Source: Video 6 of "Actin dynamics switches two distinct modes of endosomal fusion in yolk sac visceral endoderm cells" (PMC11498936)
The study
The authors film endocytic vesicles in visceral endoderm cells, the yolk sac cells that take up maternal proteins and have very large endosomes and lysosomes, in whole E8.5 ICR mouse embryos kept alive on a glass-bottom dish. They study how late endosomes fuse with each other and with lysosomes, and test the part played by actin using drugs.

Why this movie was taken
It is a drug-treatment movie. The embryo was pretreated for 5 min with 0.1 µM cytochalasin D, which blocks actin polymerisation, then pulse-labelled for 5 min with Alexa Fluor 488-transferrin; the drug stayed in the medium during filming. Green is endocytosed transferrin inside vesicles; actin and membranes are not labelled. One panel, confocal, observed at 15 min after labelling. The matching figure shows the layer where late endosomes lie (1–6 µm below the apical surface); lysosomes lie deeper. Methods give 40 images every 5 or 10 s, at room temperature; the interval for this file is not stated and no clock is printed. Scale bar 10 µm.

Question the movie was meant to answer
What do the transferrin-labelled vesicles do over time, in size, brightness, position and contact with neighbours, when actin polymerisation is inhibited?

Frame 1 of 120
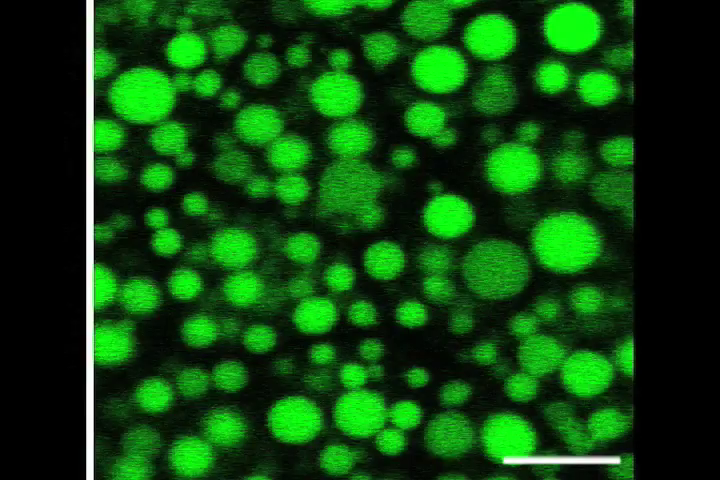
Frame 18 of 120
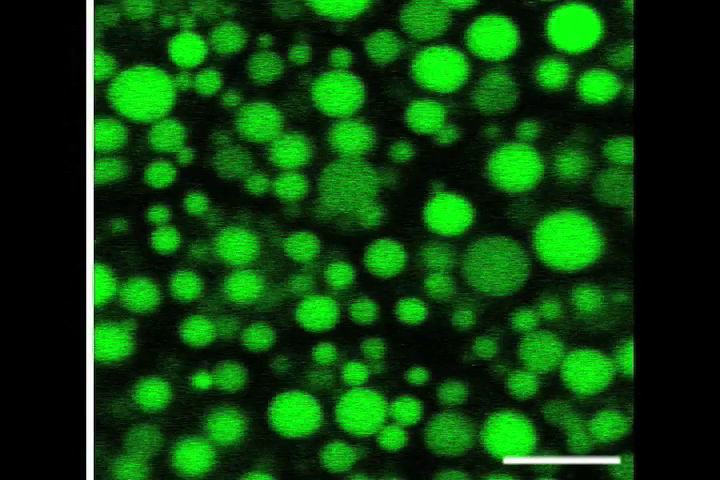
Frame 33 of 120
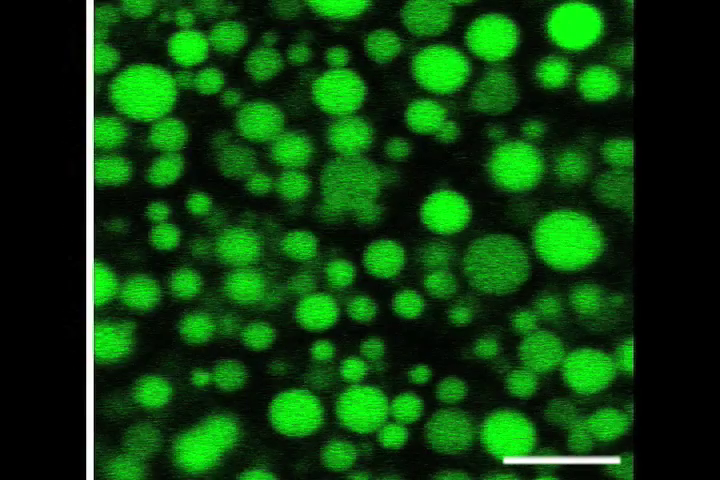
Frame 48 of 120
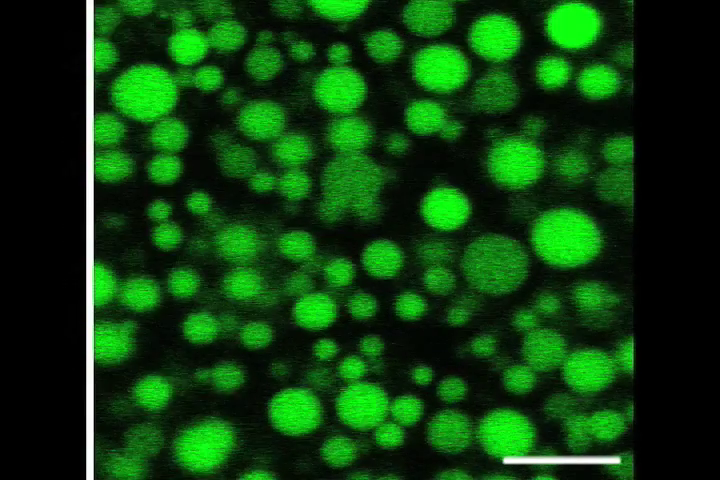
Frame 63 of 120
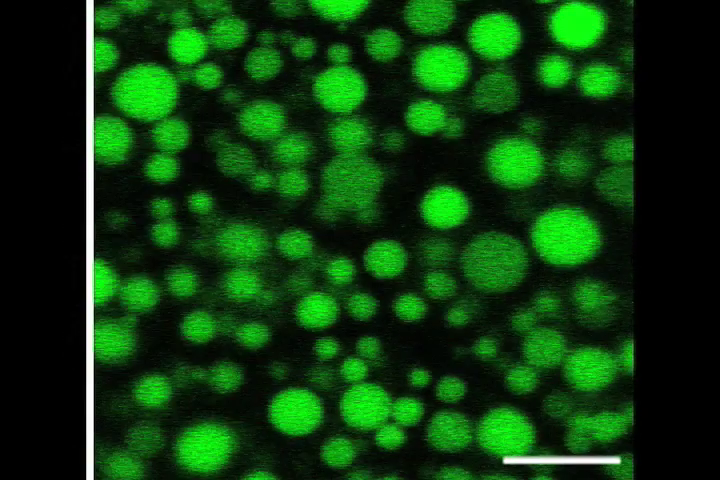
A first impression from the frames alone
The dimmer partner reaches its neighbour's brightness well before the two visibly merge. Seen: the lower endosome is clearly dimmer than the upper through about frame 18, brightens and broadens through 24-33, and then matches it. The two outlines stay separate until about frame 50 and are one body by 54. Inference: a narrow or flickering pore could have let transferrin equalise long before the neck widened, so that pore opening and neck expansion are separate steps. Alternatives are that the lower endosome rose toward its widest plane or fused with something beyond the image edge. Its apparent growth favours these alternatives as much as a pore.

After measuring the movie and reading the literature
Endosome brightens before merging; no draining neighbour seen
In one pair of endosomes at the picture edge, the dim one brightens about ten images before the two merge, but its bright neighbour shows no matching loss at that moment, so an early pore between them is not supported and the true source of the extra signal is out of view and untested.

What cannot be tested comes first: one focal plane, one dye, and a pair cut by the picture edge cannot show where extra transferrin came from. This is one pair.

Two late endosomes sit one above the other at the left edge. The first reader saw the dim lower one match its neighbour's brightness long before they merged, and asked whether a narrow pore had already joined them.

The brightening is real. The movie is 40 images, each shown about three times. The lower endosome holds 146-158 grey levels for six images, then steps to 174, 188 and 193; its ratio to the upper goes from about 0.65 to 0.94. None of 30 controls rose as much (1 of 30 with a longer baseline). The two become one body about ten images later, roughly 100 s if the interval is 10 s (inferred). But the match does not hold: the ratio falls to 0.82 by f42 before recovering, and the lower half returns to its starting brightness.

A pore predicts that the upper endosome loses what the lower gains, about 11-17% for assumed radii. In the main step it was unchanged (1.007; 27 of 30 controls at or below it). Shortly after, it sat mid-range (11 of 30 at or below). Some measurements point the other way: by u9-13 it was at the low end (6 of 30), and with the longest baseline lower still (2 of 30). Most of that early deficit came before the rise began, so its timing does not fit. The visible total of the pair rose by up to about 10%. The first gain was largest facing the picture edge (+25%), smaller facing the neighbour (+16%), and nearly absent opposite the edge (+3%).

My best guess, about even odds, is an ordinary fusion with something brighter out of view, plus small focus shifts. No partner is seen, and homotypic fusion is rare this late in untreated cells (Fig 9A). Focus alone could contribute, but a simple model gives only 5-15%. Lysosome contact fits less well, since the endosome grew.

Elsewhere, 1 clear pair of 3 tracked in untreated Video 1 also brightened before merging, again with no partner loss beyond field-wide dimming, and its lobes stayed unequal after joining. Videos 2, 3, 4 and 7 gave no clean test.

The source paper already separates pore opening from neck widening as bridge fusion, and PMC8186482 describes small pores in HeLa cells. What remains is an unexplained brightening, best checked with two dyes and z-stacks away from the edge.

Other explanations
1. Focus or position change alone (about 0.25). For: fall-back by u14, halves behaving differently, later diameter growth, lobes still unequal after joining. Against: a sphere model gives only about 5-15% brightening (axial blur assumed), and the first +18% comes without growth.
2. Narrow or flickering pore with the upper endosome (about 0.1). For: ratio briefly near 1; they later merge; top half +16% at u6; late upper dimming is at the low end of controls (6 of 30 at or below; 2 of 30 with the u0-5 baseline). Against: upper unchanged during the main step, early dimming preceded the rise, visible total rose, match not kept, valley unfilled. Not excluded: both are cut by the edge and display intensity may be non-linear.
3. Start of lysosome fusion, where transferrin brightens then falls (Fig 3A, D) (about 0.1). For: brightening then part decline. Against: the paper's example shrinks and vanishes; this one grows, then merges with an endosome.
4. Saturation, bleaching or scan fault (<0.05): controls and other edge vesicles do not step.

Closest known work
PMC11498936 (opened, the source): nearest. Same cells, dye and drug; slow explosive and narrow-pore bridge fusion, and Fig 3D brightening at pore opening. Left over: brightening of the dim member some images before an endosome pair merges (this pair, plus 1 clear Video 1 pair), cause unknown.
PMC8186482 (opened, passages): electron microscopy of HeLa late endocytic organelles; small pores that fail to expand could explain kiss-and-run content exchange. Same idea as the reader's pore, no live endosome pair.
PMC10761761 (abstract only): pores may open, constrict, close or dilate.
Roberts 1999: known only through the source; not found in search.

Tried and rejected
120 frames as independent: only 40 real images. Automatic merger finder: most inspected hits were segmentation errors or contacts, so four non-target pairs were tracked by hand. Controls near 250 are saturated, so the loss test was rerun with 30 controls starting at 110-225. Edge scan fault: other edge vesicles did not step. Video 3 as matched-drug test: the one pair inspected merged too early. Fig 8A as a wider view beyond the edge: not matched.

